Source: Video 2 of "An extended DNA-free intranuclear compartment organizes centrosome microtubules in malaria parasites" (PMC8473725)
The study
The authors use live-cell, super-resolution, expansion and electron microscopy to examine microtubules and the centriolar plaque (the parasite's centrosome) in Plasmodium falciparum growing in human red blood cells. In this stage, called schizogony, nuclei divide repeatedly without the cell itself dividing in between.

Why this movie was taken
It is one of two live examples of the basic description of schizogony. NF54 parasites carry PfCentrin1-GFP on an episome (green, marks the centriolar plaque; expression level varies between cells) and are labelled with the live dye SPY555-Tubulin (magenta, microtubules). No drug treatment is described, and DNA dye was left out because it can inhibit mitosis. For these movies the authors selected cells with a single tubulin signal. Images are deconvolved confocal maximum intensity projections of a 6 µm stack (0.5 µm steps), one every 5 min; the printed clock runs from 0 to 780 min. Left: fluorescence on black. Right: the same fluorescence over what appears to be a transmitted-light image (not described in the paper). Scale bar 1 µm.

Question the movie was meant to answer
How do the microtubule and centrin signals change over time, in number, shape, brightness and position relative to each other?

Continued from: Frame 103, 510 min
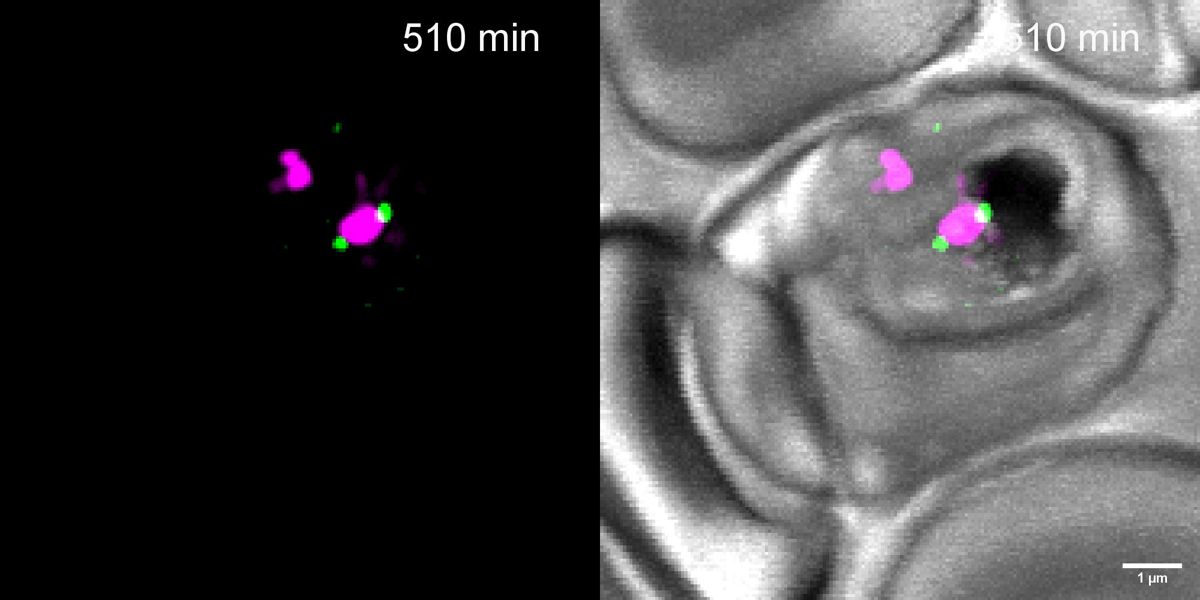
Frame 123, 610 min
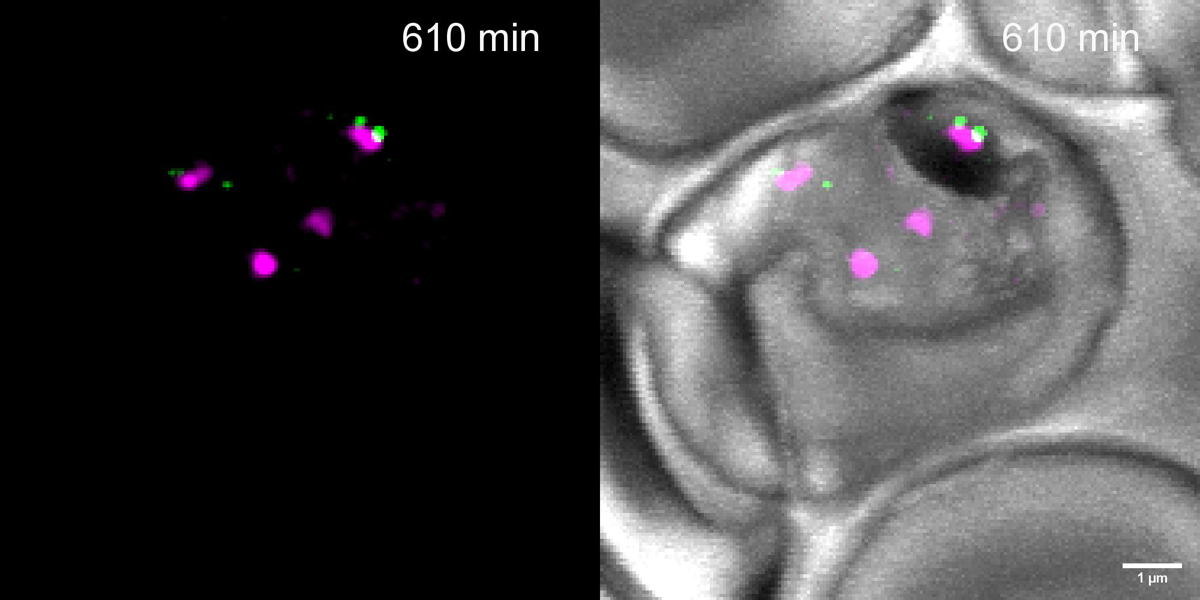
The parasite carries out its second round of spindle elongation, and both nuclei appear to take part at nearly the same time. Both spindles are compact at 525 min. From 545 min both lose their rounded shape: the one away from the haemozoin becomes two-lobed at 550–555 min and a bar about 1.5 µm long at 570 min, with PfCentrin1-GFP at its outer end only. The haemozoin-side spindle stretches into a beaded column, and its likely poles, each with centrin, lie about 2.8 µm apart at 575 min and 3.8 µm at 580 min, with tubulin fragments in line between them. That matches the first anaphase. The arrays overlap in projection at 560–570 min, so which pole belongs to which spindle is partly a guess.

Three compact bodies remain at 585 min. A fourth, dim body appears between them from 590 min and carries a small centrin focus at 600 min. It is probably the other product of the second spindle, its plaque weakly marked, but regrowth elsewhere is possible.

At 610 min two centrin foci about 0.4 µm apart sit on one side of the haemozoin-side array, perhaps a newly duplicated plaque before its poles separate.

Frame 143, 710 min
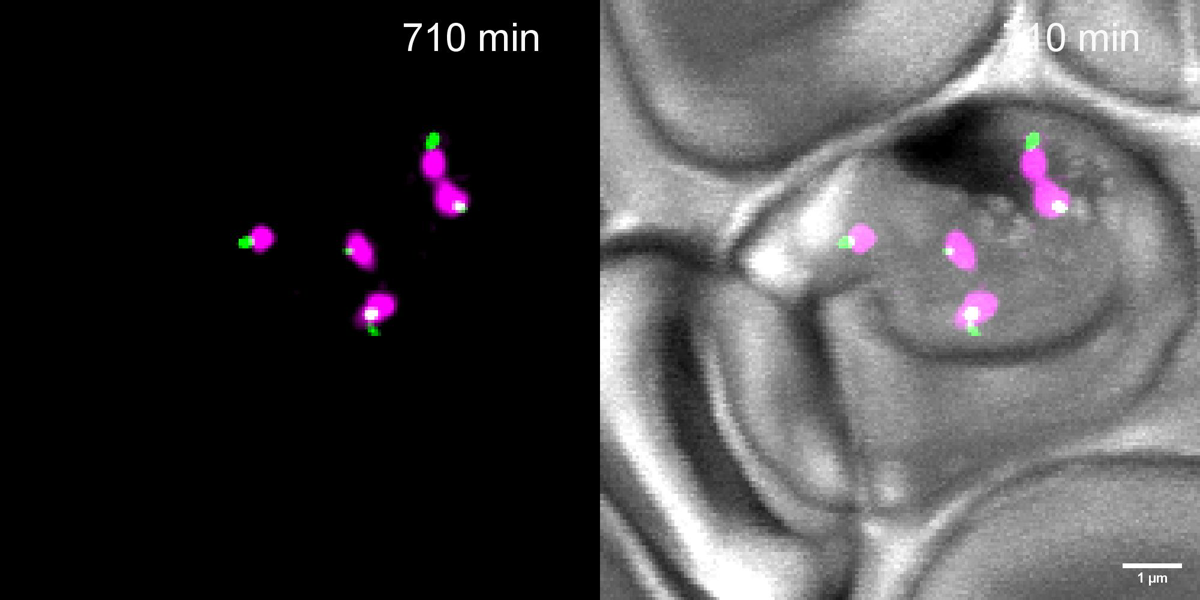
The parasite now holds four persistent, unequally advanced microtubule arrays, and the one by the haemozoin is entering another division. PfCentrin1-GFP supports my guess of a newly duplicated plaque there: the close foci of 610 min lie on opposite sides of a growing, rounded spindle by 645 min. They are about 0.8 µm apart at 695 min and 1.2 µm at 710 min, when tubulin narrows between two lobes. This is probably early spindle elongation, but the lobes still touch and the first spindle once stretched and reversed.

The array farthest from the haemozoin also grows large and gains two foci by 625 min, which stay about 0.5 µm apart and often lie toward one side. At 695–700 min it throws out short microtubule strands in several directions, then draws them in again by 705 min, so it is active but has not elongated.

The other two stay smaller. The once-dim fourth body brightens and repeatedly carries a centrin focus, at 620, 655–665 and 710 min, so it is probably organised by a real plaque.

Size and timing suggest the two large arrays are sisters from the haemozoin-side spindle, and the two small ones products of the other, whose stretching was seen at 550–570 min.

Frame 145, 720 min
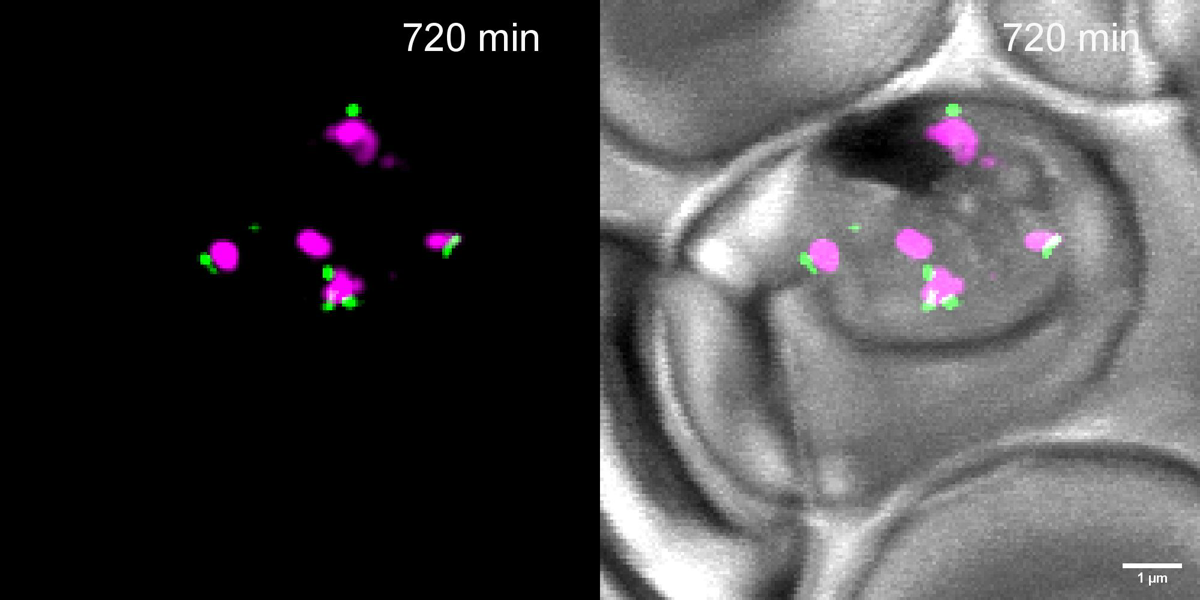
The parasite drives the haemozoin-side spindle through anaphase, and this time the two-lobed stage I hesitated over at 710 min was a real prelude to division. Its PfCentrin1-GFP poles jump from 1.2 µm to about 3.7 µm apart within 5 min, joined at 715 min only by a broken trail of weak tubulin. This suggests overlapping microtubules slid apart, probably motor-driven, while polymer thinned in the middle.

By 720 min the trail is almost gone and tubulin has drawn back toward each pole: a larger, tailed array beside the haemozoin and a small compact one with centrin along its outer face. The poles now measure about 2.8 µm apart, perhaps from recoil or tilt. The parasite therefore holds five arrays; chromosome segregation remains an inference.

The other nuclei stay out of step. The large array farthest from the haemozoin looks lobed, with three nearby centrin foci. Two sit close together on its outer side; the third could be a separating pole, or the plaque of the small neighbour, which has lost its own focus.

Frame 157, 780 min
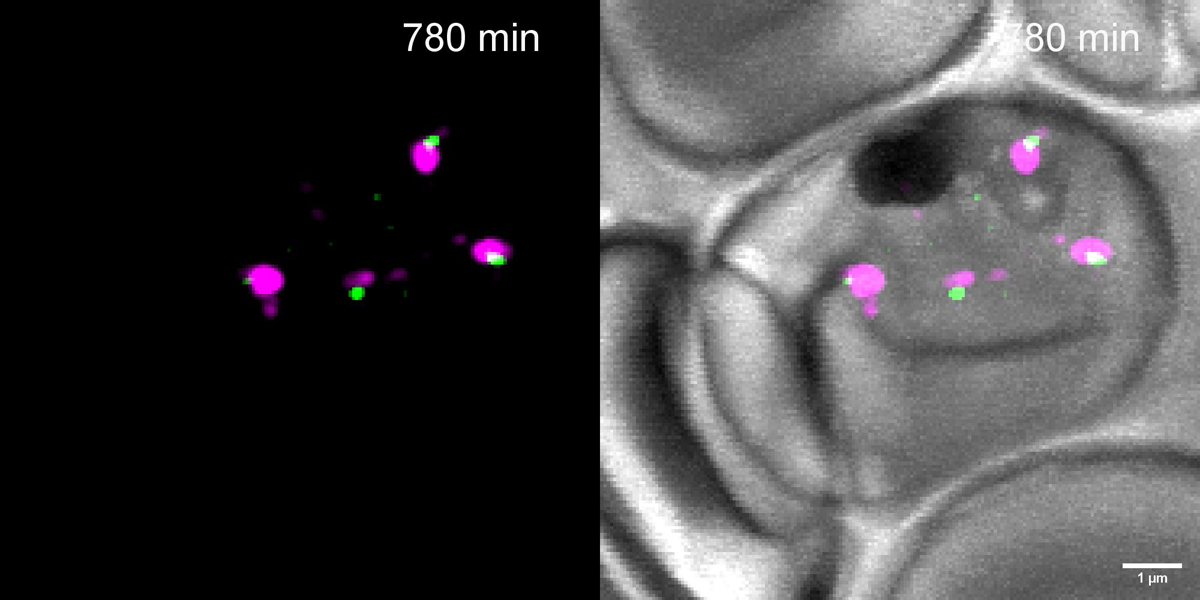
The parasite takes another nucleus through probable anaphase. The lobed array farthest from the haemozoin lengthens by 730 min. By 740 min a broken microtubule trail spans almost 2 µm with PfCentrin1-GFP near both ends, so the extra focus at 720 min was probably a separating pole. This comes 15–25 min after its presumed sister divided, a modest lag between nuclei sharing one cytoplasm. By 750 min the trail is gone, leaving six arrays.

The products behave differently. The two plaques from the 715 min division regrow compact, centrin-bearing arrays, while the newest pair dims by 780 min. The central array breaks into faint strands at 770 min and almost vanishes, which could be another anaphase, depolymerisation or lost focus, so fewer visible arrays need not mean fewer nuclei. The array farthest along the opposite side repeatedly shows two close centrin foci, probably a duplicated plaque, but does not elongate. The haemozoin compacts; no daughter cells are visible, so schizogony is unfinished when recording ends.

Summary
The parasite repeatedly divides its spindles in one shared cytoplasm, each organised by a centriolar plaque probably embedded in an intact nuclear envelope, as known from other work. It starts with faint, unstable tubulin specks, then builds one lasting, remodelling array from 115 min that fits a hemispindle. PfCentrin1-GFP joins it from 190 min, just before it becomes a compact, rounded spindle at about 205 min. Centrin pairs flank the spindle at 235 and 280 min and mark both poles repeatedly from 305 to 345 min. The microtubules extend across the pole axis and draw back at 365–380 min; then the poles themselves separate from 395 min, reaching about 3.6 µm by 410 min while the middle thins to a faint strand, probably after motor-driven sliding and depolymerisation. Both plaques regather compact arrays by 445 min. Both daughter spindles stretch at 545–580 min, and four arrays are present from about 590 min. Further anaphase-like elongations at 715 and 740 min give six by 750 min, though some then fade. Without DNA dye, chromosome segregation and nuclear number are inferred; no daughter cells form.

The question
The movie answers it partly. It shows clearly that one tubulin signal becomes several through repeated cycles of compact body, abrupt extension, central thinning and regathering (300, 400–445, 550–585, 715–720, 740–750 min). Tubulin brightens as spindles condense, and dims along the middle during extension. Centrin appears as foci beside or capping the microtubules rather than along them. One recurrent focus (190–230 min) becomes two, intermittently at 235–280 min and then about 1 µm apart (335–345, 385 min); these separate with the microtubules (395–410 min), and close pairs later reappear (610 min). Centrin counts are not fully settled, because foci flicker and some arrays lack them; low episomal expression or depth may explain this. Some array parentage is also unresolved, especially where the two spindles overlap at 560–570 min.

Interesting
1. At 365–375 min the first spindle's microtubules lengthen to nearly 2 µm at a steep angle to the line joining the centrin foci, which stay within about 1 µm, and shorten by 380 min. This could be outer-microtubule growth before the spindle realigns, or a failed extension; short extensions and contractions were often seen in parasites depleted of a centrin-binding plaque protein that failed to divide (PMC10180636), but this untreated cell goes on to divide. I am moderately sure of the reversal, less of its cause, as tilt could contribute. Faster 3D imaging with kinetochore and pole markers would test it.

2. Two presumed sister spindles elongate 15–25 min apart (715, then 730–740 min). Each nucleus may have its own mitotic timing despite a shared cytoplasm. The lag is fairly clear, but the sisterhood is not. Tracking nuclei with a genetically encoded nuclear marker would test this.

3. Lasting tubulin (115 min) precedes centrin at the array (190 min) by about 75 min, suggesting that microtubules can nucleate before much centrin gathers. No focus touches the array in that time, and one does in almost every later frame through 345 min, so the order is fairly clear in this cell and agrees with fixed parasites, where the first hemispindle forms before centrin is visible (PMC10727503). Weak expression could still hide early centrin. Centrin also joins just before the array becomes compact, so plaque maturation and spindle formation may be linked. Endogenous tagging with an independent plaque marker would test both.

